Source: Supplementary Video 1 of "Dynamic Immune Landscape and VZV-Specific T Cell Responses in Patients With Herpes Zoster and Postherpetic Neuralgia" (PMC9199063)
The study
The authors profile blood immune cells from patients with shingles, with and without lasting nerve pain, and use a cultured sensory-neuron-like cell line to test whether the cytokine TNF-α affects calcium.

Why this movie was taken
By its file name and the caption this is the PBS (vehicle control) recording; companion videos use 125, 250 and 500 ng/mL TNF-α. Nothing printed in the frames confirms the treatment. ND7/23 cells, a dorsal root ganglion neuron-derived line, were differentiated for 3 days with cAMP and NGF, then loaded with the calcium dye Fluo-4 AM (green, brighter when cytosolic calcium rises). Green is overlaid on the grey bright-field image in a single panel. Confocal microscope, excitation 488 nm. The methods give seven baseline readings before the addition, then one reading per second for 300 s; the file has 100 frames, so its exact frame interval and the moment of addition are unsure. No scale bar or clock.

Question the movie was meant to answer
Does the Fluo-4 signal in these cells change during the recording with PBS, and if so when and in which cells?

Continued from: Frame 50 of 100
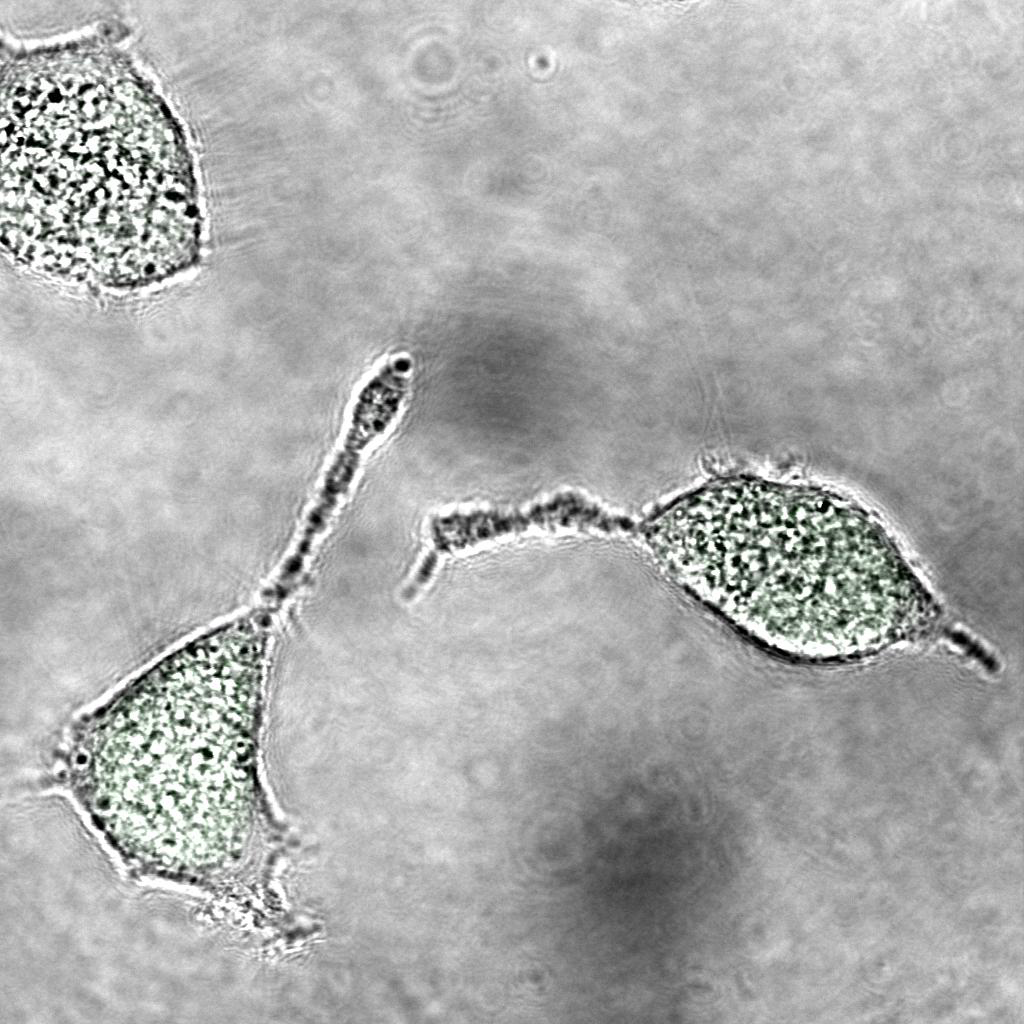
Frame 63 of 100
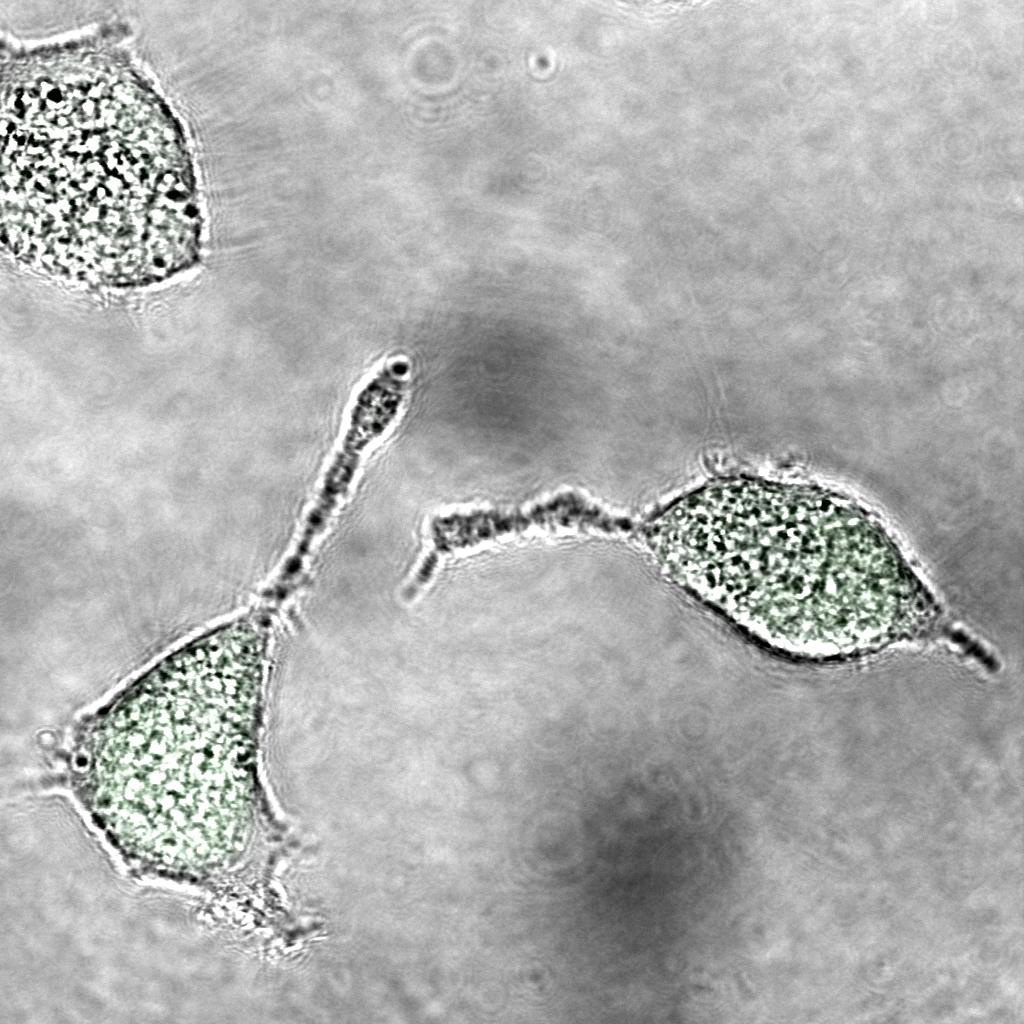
The triangular soma and the spindle-shaped cell carry on brightening: Fluo-4 gains more than another quarter in the triangular soma and about a seventh in the spindle-shaped cell, still mostly in its half near the short process. Both somata now stand well above their own baselines. The field-edge cell's total stays level, because its early patches have nearly faded while its diffuse signal has levelled off at a low value. This difference weakens a uniform change in illumination as the cause, but uneven focus or dye loading could still contribute. If calcium is rising, the slow, diffuse climb without a wave fits a shift in the balance of leak and pumping better than a burst of ER release. The process shafts remain signal-free.

In the field-edge cell, the lower-corner granule moves back away from the lower margin and toward the free side edge, largely undoing its earlier step, while its neighbours stay nearly in place. Reversal of this kind fits bidirectional motor transport or tethered random motion. The triangular cell's terminal bead draws back by a barely detectable amount while the process neck holds, so any retraction is now very slow.

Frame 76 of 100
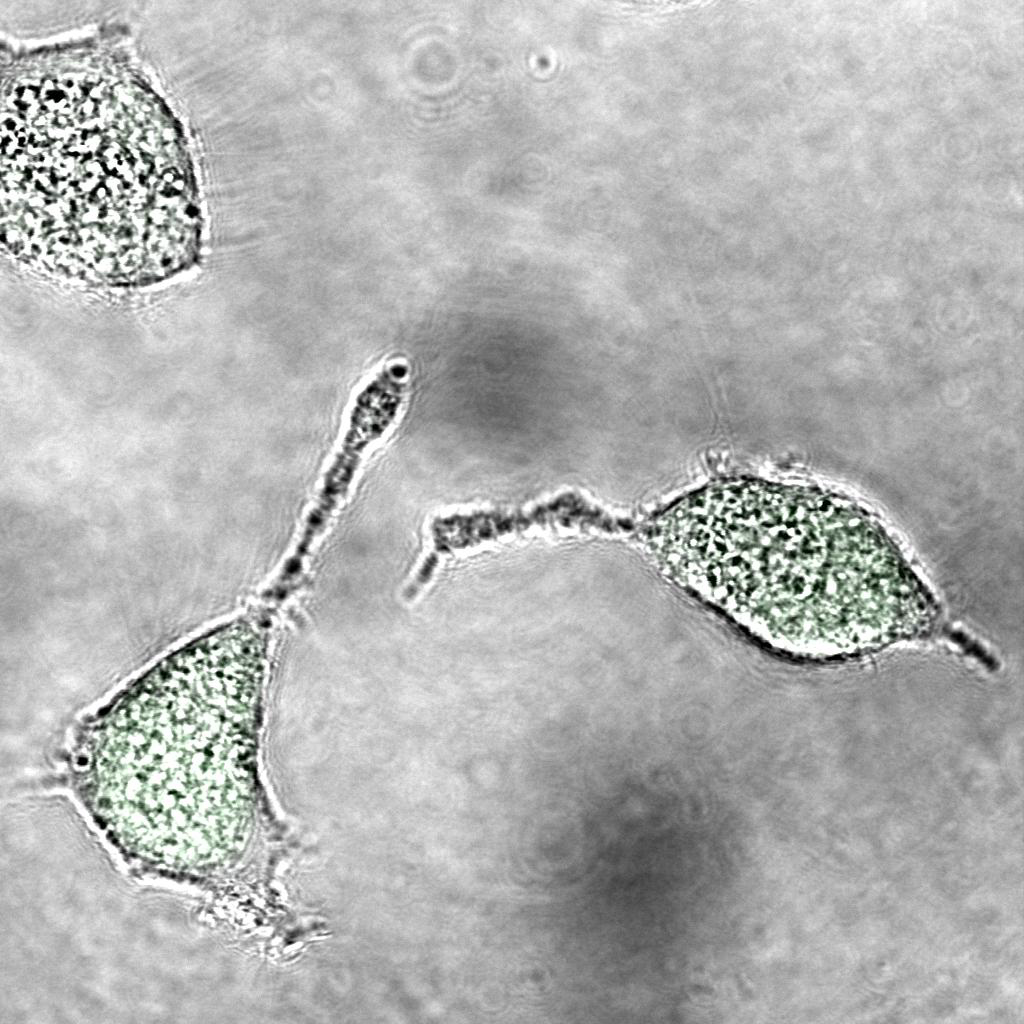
The triangular and spindle-shaped cells still gain Fluo-4, by roughly a tenth each over this interval, so the rise is slowing in the triangular soma but has not stopped. It stays diffuse, strongest in the spindle-shaped cell's half near its short process, with no wave. The field-edge cell changes little. A slowly shifted leak-and-pump balance remains possible, as do dye redistribution and focus.

Organelles go on changing in the field-edge cell. One dark granule near its free margin stays dark until about frame 73 and then begins to break up and pale, beside a bright-centred ring that was already there when the interval began. The lower-corner granule also loses contrast late, while the granule on the margin between them stays sharp and dark. Such separate changes suggest individual granules moving in depth rather than the whole cell leaving focus, so some of their earlier apparent steps may also have had a vertical part.

A rounded bulge on the spindle-shaped cell's upper margin flattens somewhat while its neighbour persists, perhaps through local membrane remodelling or a focus change. The triangular cell's process tip barely retreats.

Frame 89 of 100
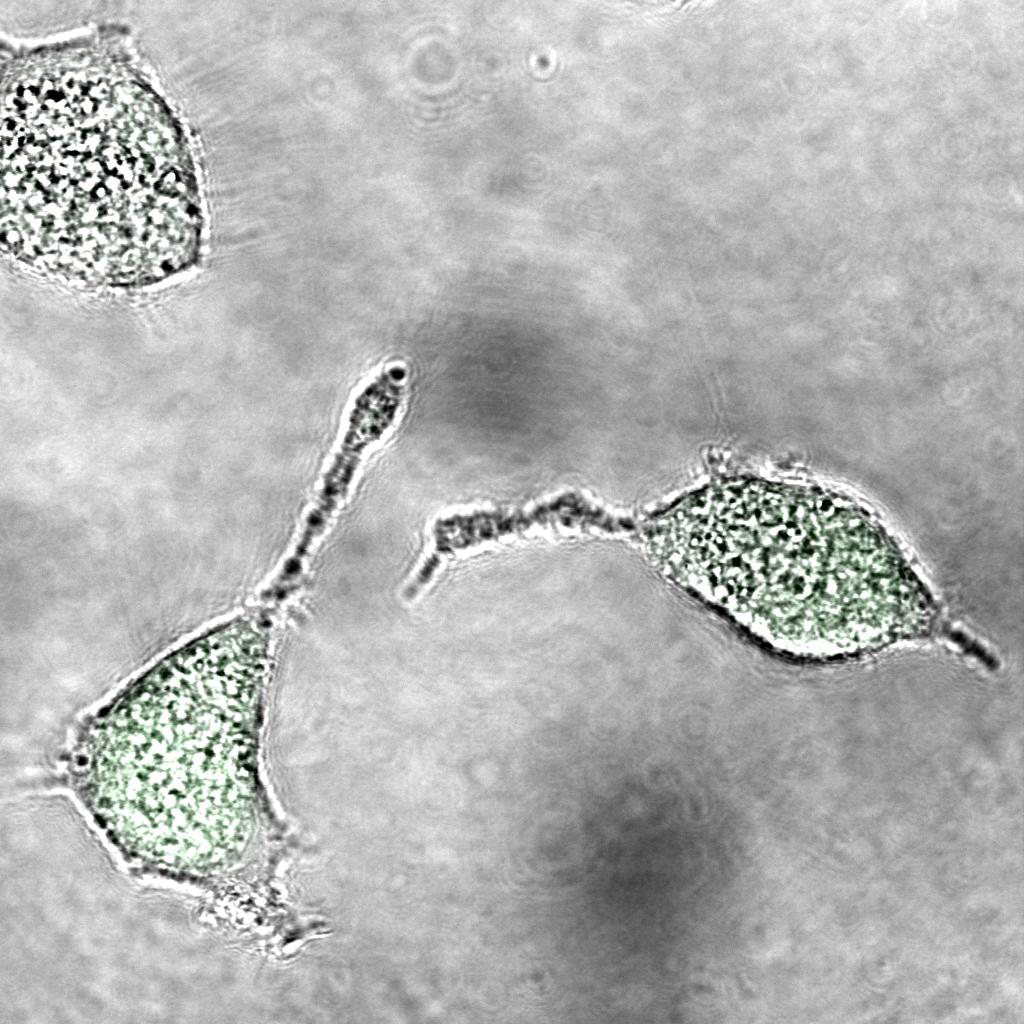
The Fluo-4 rise in the triangular soma continues to the end of this interval, bringing it to nearly three times its lowest displayed level. In the spindle-shaped cell it grows until about frame 80 and then levels off. The signal is still diffuse and forms no wave. The swollen end of the triangular cell's process, nearly dark until now, shows a faint Fluo-4 signal, while its shaft stays dark, as expected if only the thicker swelling holds enough dye. The field-edge cell stays level, so there is no large rise common to the three cells.

In the field-edge cell, the granule that had begun to pale nearly disappears, the margin granule shrinks slightly, and the dark spot near the lower corner sharpens again. Separate granules are probably still moving in depth. However, the vesicle at the triangular cell's fibre-bearing corner also loses some of its bright halo, so a slight focus shift may contribute there and to the Fluo-4 change. The process's terminal bead edges toward the soma by a barely detectable amount while the neck holds, so retraction remains very slow.

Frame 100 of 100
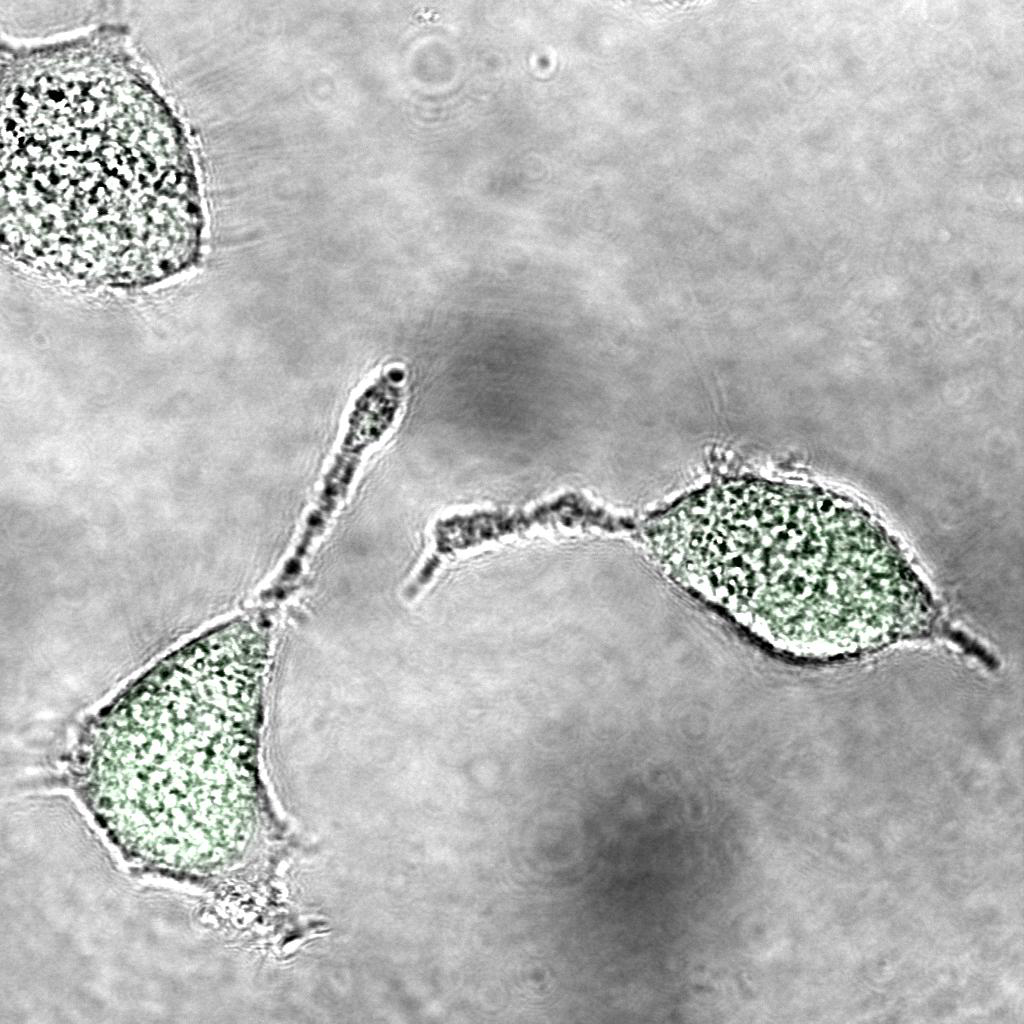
The triangular and spindle-shaped cells end the recording on a Fluo-4 plateau, at roughly two and a half to three times their lowest displayed level. The triangular soma slips very slightly and the spindle-shaped cell creeps up. The signal remains diffuse, the triangular cell's process swelling keeps a faint trace, the shafts stay dark, and the field-edge cell ends near its starting total. Because the gain built up gradually after the presumed PBS addition, it is a poor fit to a fast mechanosensitive influx or prompt ER release. A slow rise in resting calcium, dye moving from organelles into the cytosol, light stress or focus change could each contribute.

The vesicle at the triangular cell's fibre-bearing corner loses contrast late, probably by moving in depth or leaving focus, while the terminal bead draws back only barely and the neck holds.

The movie therefore supports PBS as a control without a prompt transient, but not as a flat baseline: two of three cells drift upward, and any slow rise in the TNF-α recordings has to be judged against that drift. It shows only three cells, and without a stimulus known to raise calcium it cannot show how large a rise this dye loading would reveal.

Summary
Neurons hold cytosolic calcium low by pumping it out of the cytosol against large outside and ER pools. Fluo-4 brightens when channels open faster than the pumps can compensate. These three ND7/23 cells show no fast calcium transient. From the first frame, bright Fluo-4 patches in each soma fade, probably by bleaching. A mechanical disturbance, presumably the PBS addition, crosses the field at frames 8–10; the companion recordings show similar scan breaks at about frames 7–10. From about frame 18, a diffuse Fluo-4 signal climbs slowly in the triangular soma and in the spindle-shaped cell, most in its half near the short process. It levels off at about frames 80–90, when the triangular cell's process swelling also shows a faint signal. The cells meanwhile remodel slowly: the triangular cell's process shortens by a tenth while its neck holds, and granules in the field-edge cell move separately or change appearance. These events can be timed only by frame number; one frame per second would make the whole movie about 100 s, but the interval is unconfirmed.

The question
Yes, the signal changes, but slowly and not in every cell. Whole-soma Fluo-4 falls by about a fifth in all three cells by frames 9–15. It then rises to nearly three times its lowest level in the triangular cell and about 2.6 times in the spindle-shaped cell, or about twice their frame 1 values. The field-edge cell ends near its starting total: its patches fade while a weak diffuse signal grows. No cell responds sharply at frames 8–11; only a faint step appears in the spindle-shaped cell at frame 11. The background is displayed as pure black, so a low cut-off may exaggerate these ratios. Transmitted light also brightens by about a tenth, but a shared change in illumination does not explain why the field-edge cell stays level. Focus change, dye redistribution and a real calcium rise remain possible. In two companion recordings, single cells rise far more, about twentyfold by frame 45 in one and abruptly from frame 26 in another, and then decline. The third, only 26 frames long, shows a rise of about fourfold, similar in size to the drift here, though display settings may differ. Treatment and addition time are inferred, only three cells are seen, and this recording has no positive control.

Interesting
First, the triangular cell's process shortens, fastest early and slower later, and its fibre-bearing corner also pulls inward. The shortening begins before the disturbance, so the jolt did not start it. Actomyosin contraction against weak adhesion or light stress could. In N2a neuroblastoma cells, a focused blue spot makes neurites retract, and blocking myosin II reduces this (PMC6890775), but that light was concentrated on the neurite tip. I am fairly sure of the movement, not the cause. Blebbistatin, stronger substrate coating, and no-addition or low-light controls would test it.

Second, Fluo-4 in the spindle-shaped cell changes its distribution: patches near the long process dominate at frame 1, then a diffuse signal in the opposite half by frames 37–100. The fade and the rise have different time courses, so they are probably separate processes, perhaps bleaching of trapped dye and a slow cytosolic or nuclear gain; focal tilt is also possible. Z-stacks with a ratiometric dye or a calcium-insensitive reference would separate them.

Third, dark granules become prominent in the field-edge cell by frame 37. One steps toward the lower margin and back, and another pales after about frame 73. They may be endosomes, lysosomes or lipid droplets, partly moving in depth; their identity is a guess. LysoTracker, a lipid dye and nocodazole with volumetric imaging would test identity and transport.

